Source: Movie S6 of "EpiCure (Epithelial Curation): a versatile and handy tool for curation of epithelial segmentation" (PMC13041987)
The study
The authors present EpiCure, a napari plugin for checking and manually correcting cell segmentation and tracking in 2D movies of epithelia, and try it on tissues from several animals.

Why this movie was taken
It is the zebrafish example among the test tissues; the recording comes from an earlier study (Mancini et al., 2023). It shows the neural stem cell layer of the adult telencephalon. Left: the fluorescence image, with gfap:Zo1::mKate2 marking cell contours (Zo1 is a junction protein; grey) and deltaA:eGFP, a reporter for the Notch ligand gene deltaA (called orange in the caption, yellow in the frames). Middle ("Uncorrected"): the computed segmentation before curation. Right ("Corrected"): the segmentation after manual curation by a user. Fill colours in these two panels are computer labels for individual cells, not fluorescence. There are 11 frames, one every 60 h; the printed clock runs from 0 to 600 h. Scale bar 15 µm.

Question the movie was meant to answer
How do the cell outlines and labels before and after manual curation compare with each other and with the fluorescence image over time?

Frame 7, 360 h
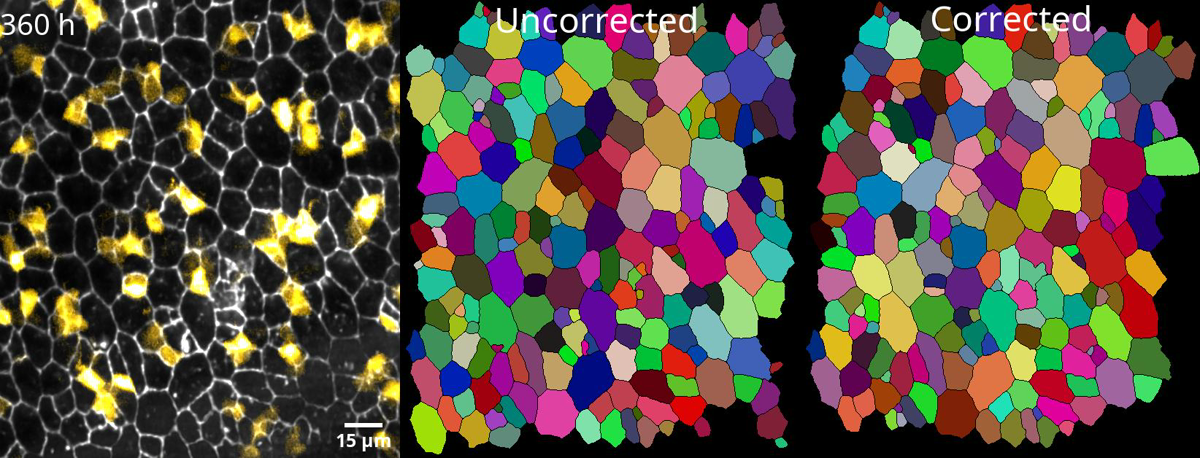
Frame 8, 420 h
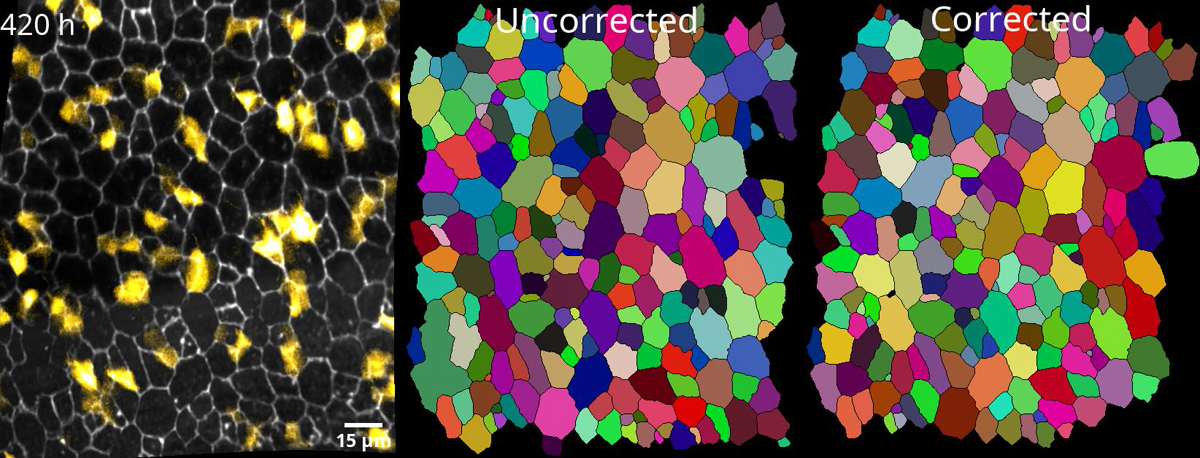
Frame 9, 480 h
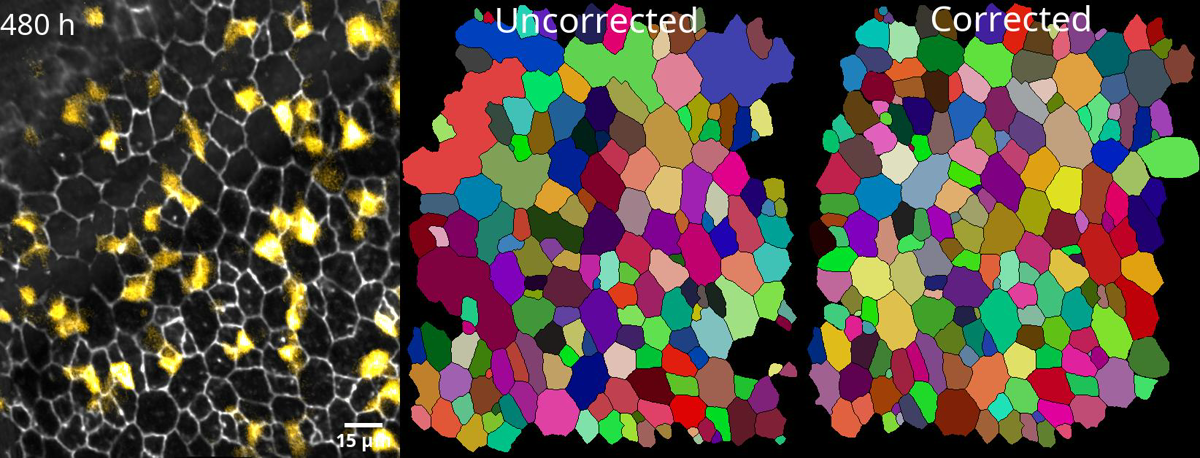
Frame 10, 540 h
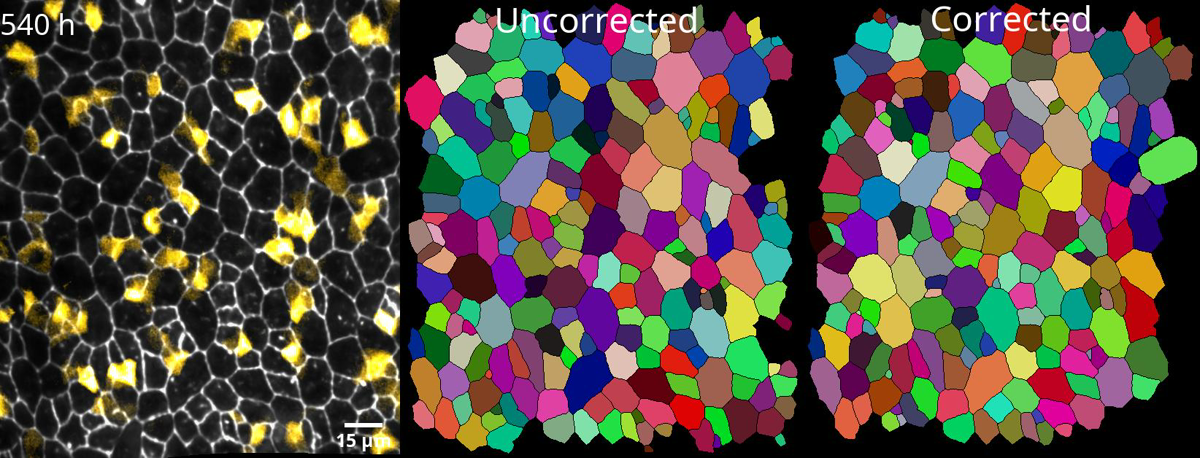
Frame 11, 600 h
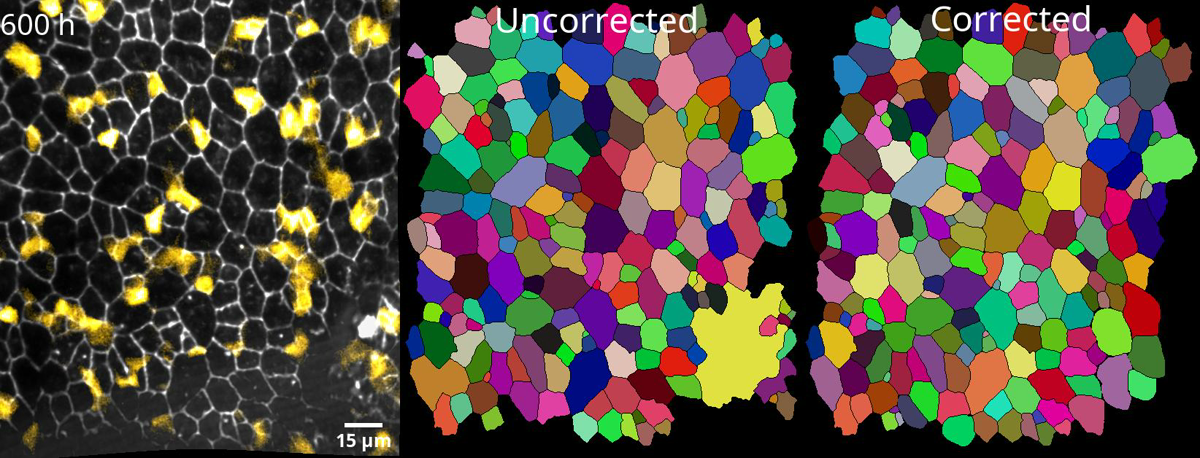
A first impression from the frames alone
New deltaA onset occurs in daughters touching cells that are already deltaA-positive. Seen: at 480 h weak GFP starts in a daughter directly below a long-standing bright group. At 540 h a small round outline with faint GFP appears between two bright groups, and at 600 h another onset lies beside a cluster. Established: simple lateral inhibition predicts that contact with Delta-presenting cells suppresses deltaA in neighbours. Inference: division may briefly free one daughter from inhibition, older positive cells may have stopped signalling, or fate may be inherited asymmetrically regardless of neighbours. Spill of GFP from bulging neighbour bodies is the main alternative, but in the 480 h lineage the signal grows and becomes compact by 600 h, which favours true expression.

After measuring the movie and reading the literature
New deltaA cells touch positive neighbours near chance
In one field of adult zebrafish brain, daughters of deltaA-dark stem cells do switch the deltaA reporter on, but the eight that could be tested touched already-positive cells about as often as other dark cells did (5 of 8, against 4.7 expected).

Adult zebrafish neural stem cells that lack deltaA sometimes divide and give a deltaA-positive daughter. The first reader saw three such onsets beside positive cells and asked how this fits lateral inhibition. No cause can be tested in this movie: it has no Notch reporter, z-stack or perturbation.

I used the Corrected panel, which overlays the fluorescence with zero offset, to recover cells, contacts and lineages. The 480 h onset is real: weak GFP peaks in the centre of the lower daughter, and its progeny are fully positive by 600 h. The 540 h daughter is ambiguous in its first frame but its progeny are positive. The likely 600 h case lies in the left half and is seen only once.

All three of the reader's daughters touch a positive cell (2.0 expected, P=0.11), though the 480 h contact is only 5% of the outline and is gone by 540 h. The pattern does not extend. In eight interior lineages, 5 of 8 daughters touch a positive cell just after division, against 4.7 for matched dark cells (total contacts P=0.32). When the branch is first positive it is 3 of 8 against 4.4. No single lineage drives this (P 0.21-0.61). A ring measure puts onset daughters at the 49th percentile of dark cells. The same count detects paired daughters of positive mothers (16 against 5.7).

Several results lean the other way or limit the claim. Only an excess of about 1.7-fold would have been detected. First-frame totals sit slightly above null; mothers reach P=0.09 and dark sisters P=0.08 at one threshold each. Two onsets fade and one disappears in a dim frame. Just one zero-contact case is clean, and it is one of those that fade. Two dark divisions show no onset at all, and the sister in the 540 h pair also scores above 0.5, probably from spill.

The EpiCure paper uses the movie only for curation; its Figure 5 and Figure Sup 5 show no deltaA analysis. Mancini 2023, the origin of the recording, already reports onset after division in one daughter, unchanged by Notch blockade (PMC10854430). Ortica 2026 finds that Notch3 activity does not follow the number of deltaA-positive neighbours (PMC13136484). What is left as new is a contact count at onset, and it is null; Dray 2021 could not be read.

Seen: onset in daughters of dark cells, with no detectable excess of positive contacts in 8 lineages of one field. Inferred: contact is largely incidental. Untested: what chooses the daughter. The 40 divisions in the full Mancini tracks could decide.

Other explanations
1. Positive neighbours promote or mark onset (about 10%). For: reader's three all touch (3/3, 2.0 expected, P 0.11, picked after looking); all-eight totals slightly above null. Against: 5/8 against 4.7, 3/8 against 4.4 when first positive.
2. Lateral inhibition selects the less-contacted sister (about 15%). For: 5 of 8 onset daughters have less GFP around them than their sister, including 480, 540 and 600 h; dark sisters 11 contacts against 7.2, P=0.08 at threshold 0.4. Against: 3 of 8 go the other way, p=0.55; contact totals nearly equal at threshold 0.5 (8 against 9); published outcome insensitive to Notch blockade.
3. Spill from bulging bodies: unlikely for the 480 h lineage (under 10%), possible for the 540 h first frame and for (164,179). For: spill over the 480 h mother at 420 h; the source study describes bodies ballooning beyond the apical surface. Against: centre-peaked signal and later rise at 480 h. Spill can also alter neighbour calls; the ring measure was added for this reason but it includes spill.
4. Brief release from inhibition at division, or old positive cells no longer signalling: not testable here.

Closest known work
PMC10854430 (Mancini 2023, origin of the recording; passages opened). Same: deltaA onset after division of deltaA-negative NSCs, one daughter positive, sometimes seen only at the next time point, GFP spill noted. It says asymmetry might depend on cell-cell interactions or contextual cues, then finds daughter outcome unchanged by Notch blockade. Left as new: a count of deltaA-positive contacts at onset, not found in the passages read; here it gives a null result in 8 lineages.
PMC13136484 (Ortica 2026; passages opened). Same: counts deltaA-positive direct neighbours; N3ICD does not correlate with that number. Differs: static tissue and Notch3 activity, not onset in daughters.
PMC11607687 (passages opened): same dataset, delamination. PMC13640502 (review, passages opened): contact-dependent Notch3 control of quiescence. PMC4631764 (opened): only references matched. PMC8363814 (Dray 2021): not available, so its neighbour analysis is unread and could contain this count.

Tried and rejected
First watershed merged cells; replaced by colour plus dark-line watershed, 169-187 cells per frame. First matched null failed on an empty pool for a 13-neighbour mother; rerun with wider tolerance. Global label shuffle gives a higher null (75% against 63% for dark cells) because positives cluster; matched dark cells used instead. Onset (35,318) left out because spill is likely; two border onsets left out, then added as a check (5/10). Four non-onset dark divisions are too few (3 contacts against 5.3 expected), and two of the four cannot serve as clean controls: (145,70) has a daughter that later divides and joins an onset lineage, and (78,196) splits only in the last frame. Two further zero-contact cases, (153,88) and (110,243), have bright bodies nearby and are not clean. The eight lineages were chosen by me from the track table, not by a preset rule.

